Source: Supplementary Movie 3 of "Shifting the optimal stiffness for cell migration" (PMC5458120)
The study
The authors build a computer simulator of cell migration based on molecular motors (such as myosin II) and adhesion 'clutches' (such as integrins), and test it by measuring migration, shape, traction and actin movement in cultured cells on gels of different stiffness.

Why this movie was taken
It is a sample of the recordings used to measure actin movement near cell edges. It shows a human U251 glioma cell expressing EGFP-actin (green, reports actin) after electroporation with the plasmid, on a polyacrylamide gel of about 9 kPa coated with type I collagen and kept at 37 °C and 5% CO2. No drug treatment is mentioned for this movie. Single panel, widefield epifluorescence, 40x/0.60 NA objective. One frame every 2 s for 3 min; the printed clock reads minutes:seconds, 00:00 to 03:00. Scale bar 20 µm.

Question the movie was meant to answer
Does the actin signal near the cell edges move over three minutes, and if so, where, in which direction and how steadily?

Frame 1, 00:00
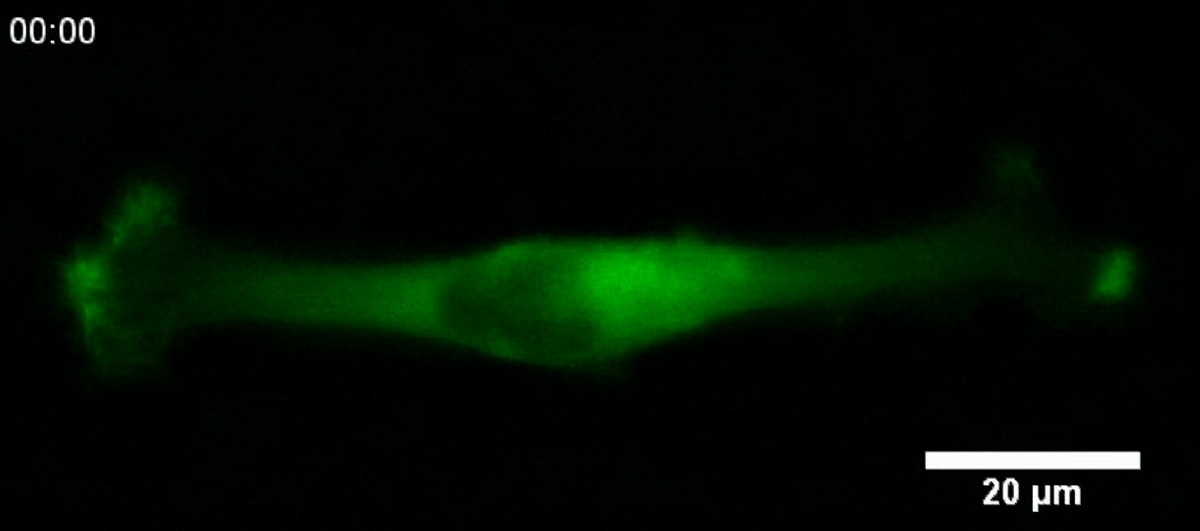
This glioma cell is stretched between two opposed ends, each probably a site where actin polymerises and integrins hold the collagen-coated gel. In migrating cells generally, filaments grow against the edge membrane while myosin II pulls the network inward, producing retrograde flow. Integrin clutches link that network to the substrate, slowing the flow and turning motor force into traction. How long each clutch holds depends on how fast it is loaded, and so on gel stiffness. The recording therefore tests whether edge actin moves inward at about 9 kPa, how steadily, and whether both ends behave alike.

At the start the cell is bipolar and about 100 µm long, with an oval nucleus that largely excludes EGFP-actin. The bright cytoplasm beside it probably reflects cell thickness and unpolymerised actin, since widefield light sums the whole depth. One process opens into a fan about 19 µm across, whose rim carries dense, uneven actin around a dim interior, as expected if assembly is concentrated at the margin. The opposite process ends in one compact actin patch and a fainter side patch, so its protrusive area looks smaller. A single frame cannot show flow, nor which end leads; myosin and integrins are unlabelled.

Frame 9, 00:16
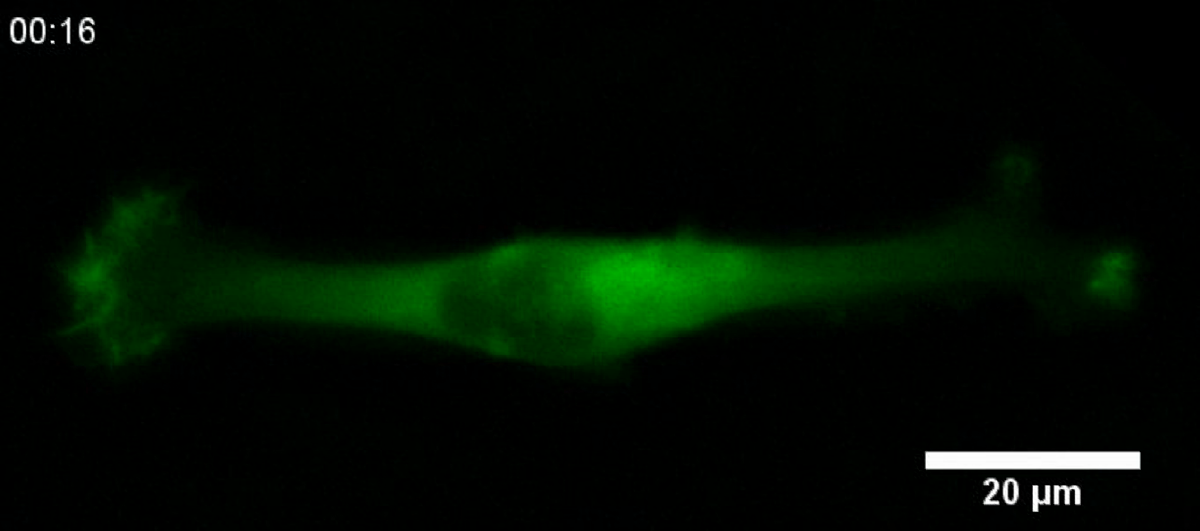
The fan's actin network is remodelling within seconds while the rest of the cell holds still, so assembly and pulling appear to be concentrated at the margin. Over these 16 s the dense focus on the rim gradually loses intensity and spreads into short ribs. Below it, diffuse actin gathers into a curved band whose inner border sits roughly 1 µm closer to the cell body. That fits early retrograde flow, but local assembly, filament bundling or a folding ruffle could look the same, so a speed would be premature.

Between 00:10 and 00:14 the fan gains a thin, filopodium-like spike a few micrometres long, with a faint veil beside it. It appears so quickly that existing filaments probably bundled or came into focus, rather than all growing anew.

At the opposite end, the compact patch becomes looser and more broken up without clear displacement. Cell length is essentially unchanged, so attachments at both ends probably still hold.

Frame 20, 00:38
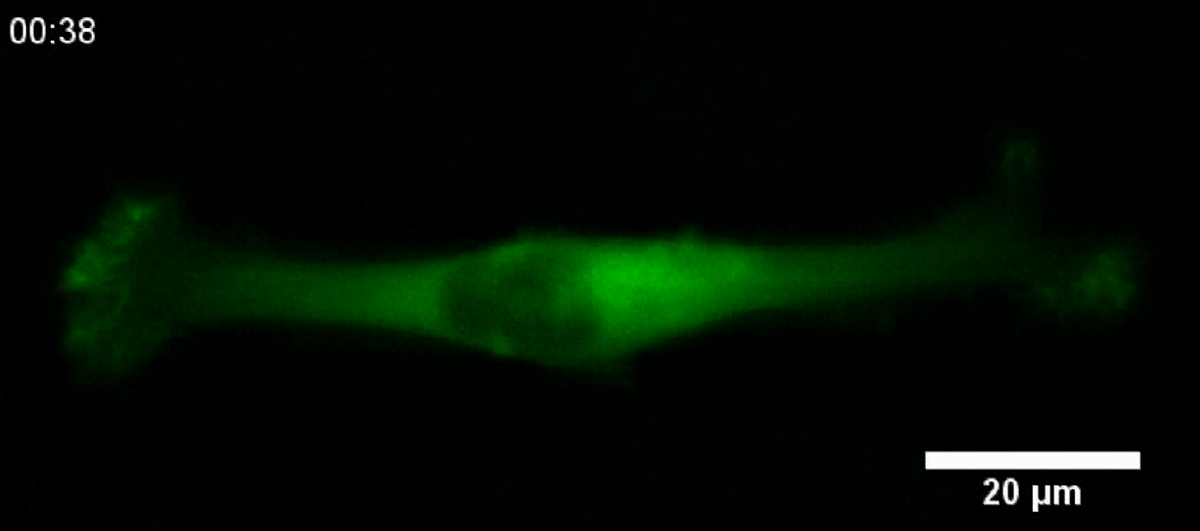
The fan keeps turning over its actin, and its dim curved band drifts about 1 µm farther toward the cell body while fading. This makes retrograde flow more likely, at a rough few tens of nanometres per second, although a folding ruffle could still mimic it. The spike and the band look briefly continuous, like one arched bundle, around 00:20 to 00:24, then dissolve by about 00:34, probably by unbundling or disassembly. The cell body stays equally bright, so bleaching is an unlikely cause. Actin instead concentrates in foci along the other half of the rim, while a faint veil spreads about 1 µm outward where the bundle was: assembly has shifted along the margin.

The opposite end is now clearly active too. From about 00:24 a thin streak forms along its margin, pointing back toward the body, then breaks up into a looser network roughly 10 µm long by 00:38. New assembly or ruffling could explain this; a steady inward flow is not evident there. The cell body holds still, so neither end is winning the pull.

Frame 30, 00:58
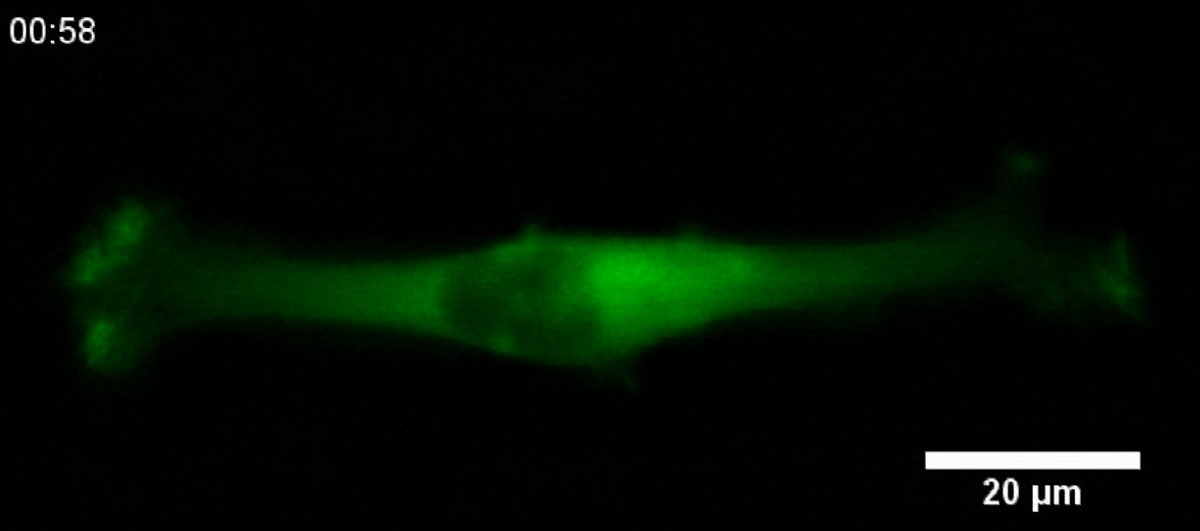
The fan is gathering its actin into fewer, denser clusters that move inward, strengthening the case for retrograde flow. In the half that had been a faint veil, actin brightens from about 00:44 and condenses by 00:52 into a compact cluster; assembly has probably returned there, with crosslinking or myosin II packing the network. Actin in this half travels roughly 2 µm toward the cell body, near 90 nm/s, and the compact cluster keeps that pace after it forms. The ribs along the other half merge into blurrier clumps, whose lower border drifts about 1 µm at nearer 60 nm/s, so flow already differs along one margin. A dim margin persists outside the clusters, so the membrane need not have withdrawn as far. The blurring also leaves room for ruffles lifting off the gel.

At the opposite end, the loose network sharpens between 00:48 and 00:52 into spiky, forked bundles reaching up to about 1 µm farther out. Its side patch meanwhile condenses and brightens, peaking around 00:48, and settles nearer the process as it begins to dim. This end thus combines local protrusion with local compaction. The cell body barely shifts, so adhesions are probably still balancing the pull.

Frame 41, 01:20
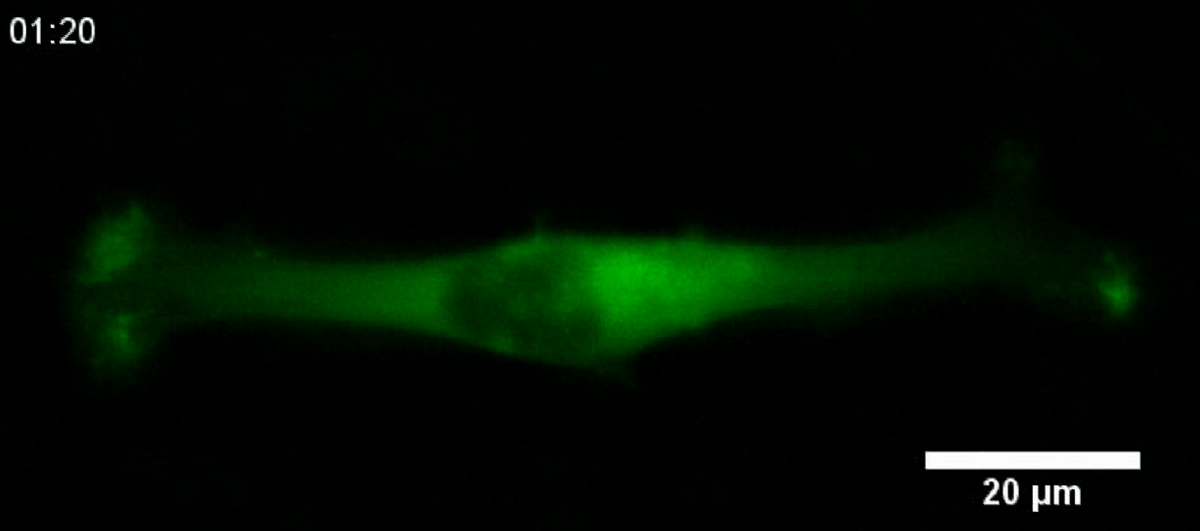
The fan now gives the clearest sign of retrograde flow. Its smaller actin cluster slides toward the cell body in nearly equal steps, about 2 µm in 22 s. That is roughly 90–105 nm/s, the pace it has held since it condensed, and so steady a drift makes a folding ruffle less likely. From about 01:06 the cluster spreads into short spokes reaching toward the rim, probably filament bundles strung out behind it, and it dims as it travels. The larger cluster behaves differently: its separate clumps merge into one smoother sheet whose centre hardly moves, although its border nearest the middle of the rim drifts inward at about 70 nm/s and its outer edge retreats by up to 1 µm. Clutch engagement or myosin pull may therefore vary along one margin. Dim actin still lies outside both clusters, but little dense network replaces what has left, so assembly at the rim has probably slackened.

At the opposite end, the forked spikes draw in by about 01:06 to a compact focus that nearly doubles in peak brightness. Its actin also starts to move bodyward, at roughly 50 nm/s along its lower side, so inward flow or contraction accompanies the packing. The side patch fades. The nucleus has crept no more than about 0.3 µm since the start.

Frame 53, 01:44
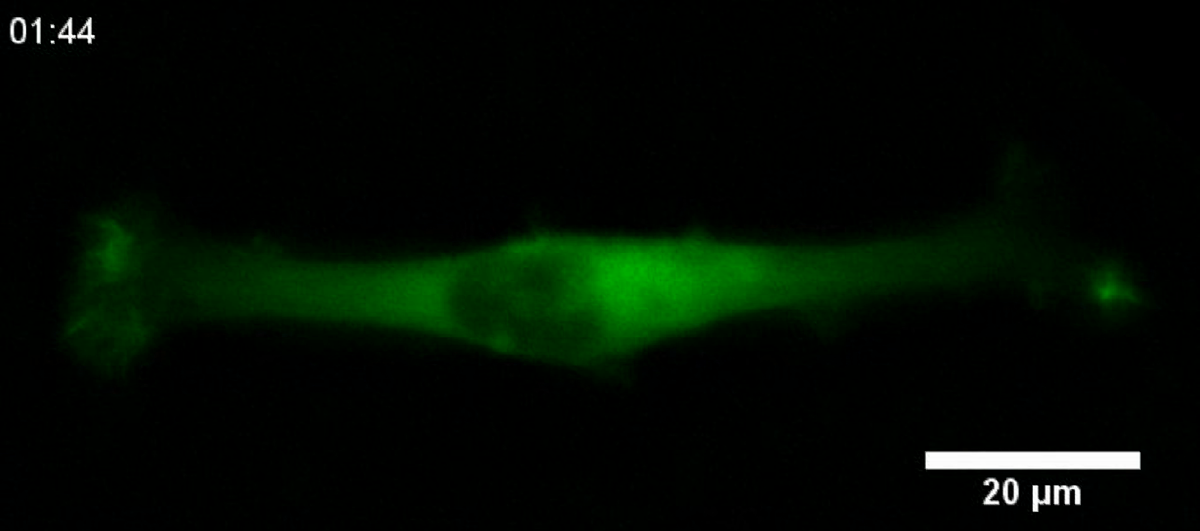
The fan resumes assembly at its rim while older actin keeps flowing inward, so the slackening inferred at 01:20 was brief. In the half with the smaller cluster, a faint veil spreads outward by roughly 1 µm by about 01:32, then fills with fine ribs and an oblique bundle near the margin by 01:40. Meanwhile, the cluster itself moves about 1 µm closer to the cell body before fading into the mesh. At roughly 45–50 nm/s, its drift has halved as it moves away from the rim, perhaps because more clutches grip there or myosin pull weakens. Opposite motions of edge and cluster suggest polymerisation outpacing retrograde flow. The larger cluster moves little; it shrinks to a focus, then resolves into a bent bundle by 01:44, probably through disassembly and crosslinking.

At the opposite end, the compact focus continues its inward drift by about 1 µm, near 50 nm/s, until roughly 01:36 and then stops, while short spikes point outward from it. That could be flow, or contraction of the patch. The side patch is at its faintest. The cell body holds still.

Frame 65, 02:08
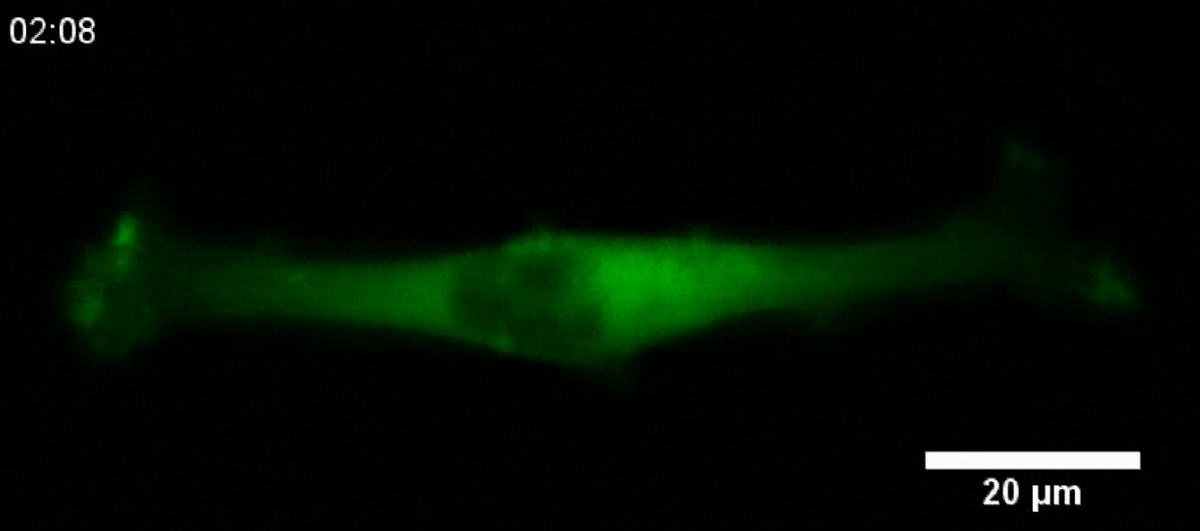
The fan swings from protrusion to local collapse, showing that its edge actin can move in bursts. In the half with the larger cluster, the bent bundle sharpens by 01:48 into a spike about 4 µm long, probably by bundling, which persists until about 02:00. Its outer part then swings toward the cell body instead of simply fading, and by 02:04 it has folded into a dense knot near its base, which moves about 0.7 µm farther bodyward by 02:08. The swing exceeds 200 nm/s and the knot covers nearly 190 nm/s, too fast to read as the earlier steady flow. The visible turning of the spike favours a folding bundle or ruffle, although a clutch failure that lets myosin II reel it in remains possible.

In the half with the smaller cluster, steady flow goes on: the mesh near the rim drifts inward at roughly 75 nm/s, and older actin nearer the body at about 45 nm/s. The oblique bundle there steepens along the margin and packs by 02:04 into a rim focus, while the fan's flank beside it withdraws about 1.5 µm.

At the opposite end, the compact focus loosens into a dimmer mesh that no longer moves inward, so its earlier inward run has ended. The side patch brightens again, so assembly has probably resumed there. The nucleus shifts by less than 0.2 µm.

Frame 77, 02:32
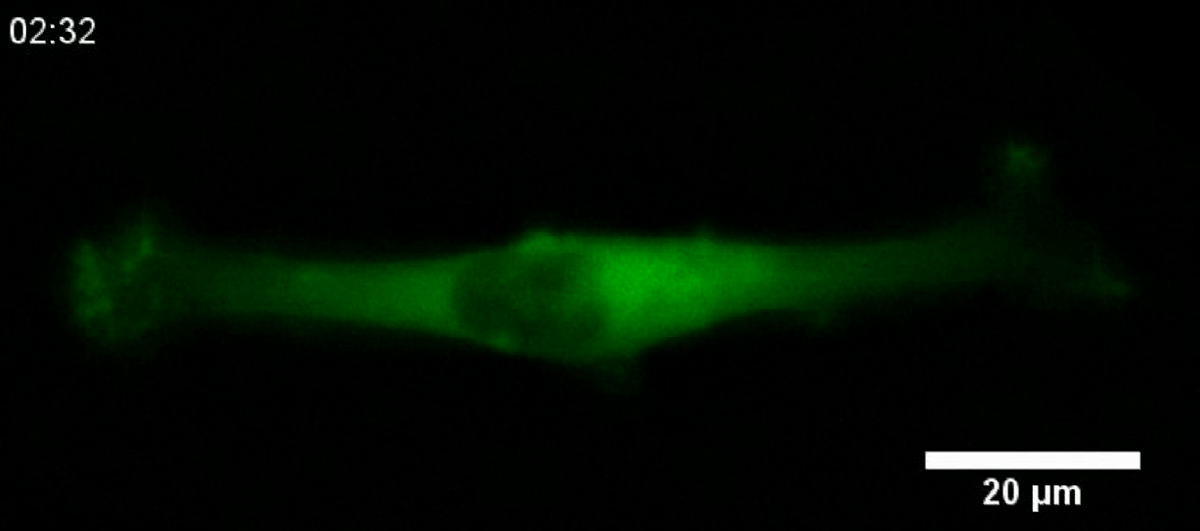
The fan returns from abrupt collapse to steady retrograde flow, with fresh assembly opening up outside it. The dense knot moves about 2 µm bodyward in 24 s, roughly 85 nm/s, close to the earlier steady run. It draws out into an oblique bundle by 02:20 to 02:24, then dims and breaks into smaller pieces, probably as filaments unbundle and disassemble on the way in. This drift suggests that the fast jump before 02:08 was a transient slip or fold, after which clutches may have regained some grip.

Nearer the middle of the rim, a veil spreads outward by about 1 µm from about 02:14 and fills with ribs by 02:32, so polymerisation there is outpacing flow. The neighbouring rim focus now drifts inward too, at about 55 nm/s, so flow still varies along one margin. The fan's lower flank draws in by roughly another 1 µm, so protrusion is narrowing onto the middle of the rim.

At the opposite end, actin shifts from the thinning, fading terminal mesh to the brightening side patch, without clear inward flow. The nucleus shifts by little more than 0.1 µm.

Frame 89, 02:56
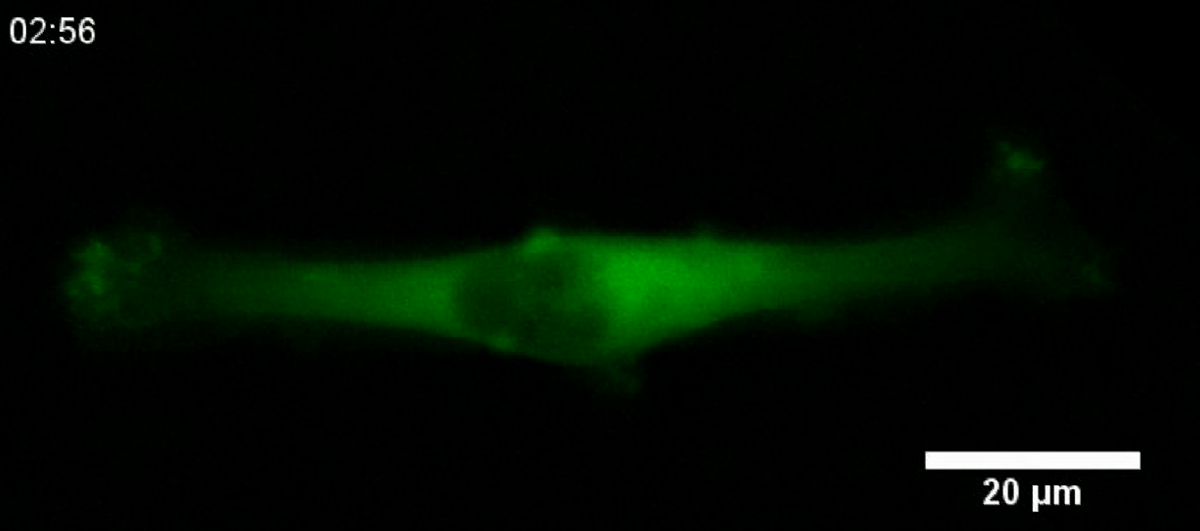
The fan keeps feeding old actin inward while building new edge, but its two clusters have changed roles. The oblique bundle moves only about 1 µm bodyward, at about 40 nm/s overall, half its earlier speed, as it dims and opens into a faint loop, probably through unbundling and disassembly. Meanwhile, ribs at the middle of the rim pack into a denser cluster, whose upper part drifts inward by roughly 1 µm after 02:44, near 65 nm/s. Just beside it, the margin pushes outward by about 0.6 µm in the last 10 s, so polymerisation there outpaces flow. Both flanks of the fan fade and draw in by about 1 µm, leaving assembly concentrated mid-rim.

The opposite end now withdraws its terminal tip by roughly 2 µm as the mesh fades, which could be weakened adhesion or lost assembly. Its side patch tightens into a spiky focus without a sustained drift, so actin there is probably held or renewed in place.

Across the recording, some actin in the fan is nearly always flowing inward, while assembly at its rim comes and goes. The nucleus has crept close to 1 µm away from the fan, but the cell as a whole has not yet migrated.

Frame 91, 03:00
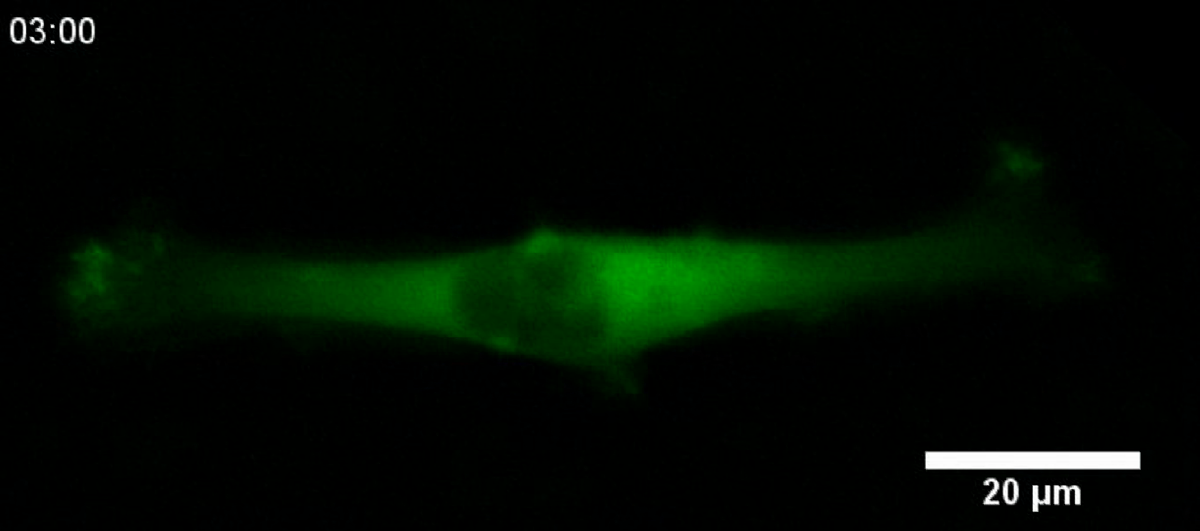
The fan's actin network keeps consolidating without measurable flow: over these 4 s, the clumps at the middle of its rim join into a more continuous cluster that stays in place, probably by crosslinking or new assembly between them. The margin beside it still edges outward by about 0.3–0.5 µm, so protrusion continues locally. The faint loop of older actin dims further without moving, consistent with continued disassembly, though slight defocus could contribute. Steady flow at 80 nm/s would carry actin only about 0.3 µm in this time, so the apparent stillness does not show that flow has stopped.

At the opposite end, the side patch holds position while its spikes soften, and the terminal tip fades a little more.

The three minutes show inward flow in the fan that is nearly continuous but uneven, mostly 40–105 nm/s, with one faster swing and slip around 02:00 to 02:08. Individual clusters slow as they move away from the rim. The nucleus ends about 1 µm farther from the fan, so the pull is close to balanced but not perfectly so. Without labelled myosin or integrins, however, the movie cannot assign these changes in speed to motors or clutches.

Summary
In migrating cells generally, actin assembles against the edge membrane, myosin II pulls the network inward, and integrin clutches link it to the gel. This bipolar glioma cell remodels actin at both ends for three minutes. In the fan, a band drifts inward by 00:38. A cluster in one half slides bodyward from about 00:38 to 01:20, then slows, while a veil and ribs rebuild the margin outside it by 01:44. In the other half a spike forms by 01:48, swings inward and folds into a knot around 02:00 to 02:04, and the knot flows inward by 02:32 as new veil spreads outside it. By 03:00 actin is concentrated mid-rim. The fan has narrowed from about 19 µm to between 10 and 14 µm, depending on where its fading edge is drawn.

At the opposite end, the terminal patch loosens (00:38), forks (00:52), compacts and drifts inward (to 01:36), then fades as its tip withdraws, while the side patch brightens (02:08 to 02:48). The nucleus creeps about 1 µm away from the fan. Adhesions probably balanced most of the pull.

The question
Largely answered for this cell. Edge actin moves, and in the fan the traceable features move toward the cell body, mostly at 40–105 nm/s, with straight tracks lasting tens of seconds. Such flow is visible somewhere in the fan nearly throughout. The clearest runs are 00:38 to 01:20 (about 4 µm, 90–105 nm/s) and 02:08 to 02:32 (about 2 µm, 85 nm/s). It is steady along one track but uneven between places: neighbouring clusters differ, and both best-tracked clusters slow to about 40–50 nm/s farther from the rim. In other spreading cells, fast lamellipodial flow gives way to slower flow at new adhesions (PMC2535565), which could explain this; adhesions are unlabelled here. One swing and slip around 02:00 to 02:08 reached about 190 nm/s or more and is probably a fold. The margin protrudes locally by 01:32 and from 02:14, so assembly is more episodic than flow. The opposite end shows one inward run, roughly 50–60 nm/s between about 00:50 and 01:36, which may be flow or contraction of the patch. Ruffling or reassembly could mimic flow in places, and one untreated cell cannot show how stiffness or motors set it.

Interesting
1. Actin alternates between the two patches of the opposite end. The side patch peaks around 00:48 when the terminal patch is weak, bottoms out around 01:30 to 01:36 when the terminal focus is bright, and rises to about 02:48 as the tip fades; the two signals are strongly anticorrelated (r about −0.9). They may compete for actin or its regulators. Confidence is moderate: there are only about two swings, and both patches dimmed together at first. Longer recordings could test it; local Rac photoactivation at one patch should dim the other.

2. The nucleus shifts about 1 µm away from the fan while a small actin spot just beneath it stays within about 0.4 µm and the fan's outer edge holds, arguing against stage drift. The fan narrows meanwhile, so force balance may be tilting. The shift is fairly certain, its cause uncertain. Traction imaging with a nuclear marker, then laser-cutting one process, would test this.

3. A small side projection beneath the nucleus lengthens late, from about 02:24. On the opposite flank, an actin-rich spot builds gradually to about twice its starting brightness and moves roughly 3 µm along the flank, away from the fan. These could be new protrusions, retraction remnants or membrane folds. Confidence in their identity is low. Membrane and paxillin labels in TIRF or confocal imaging would distinguish them.

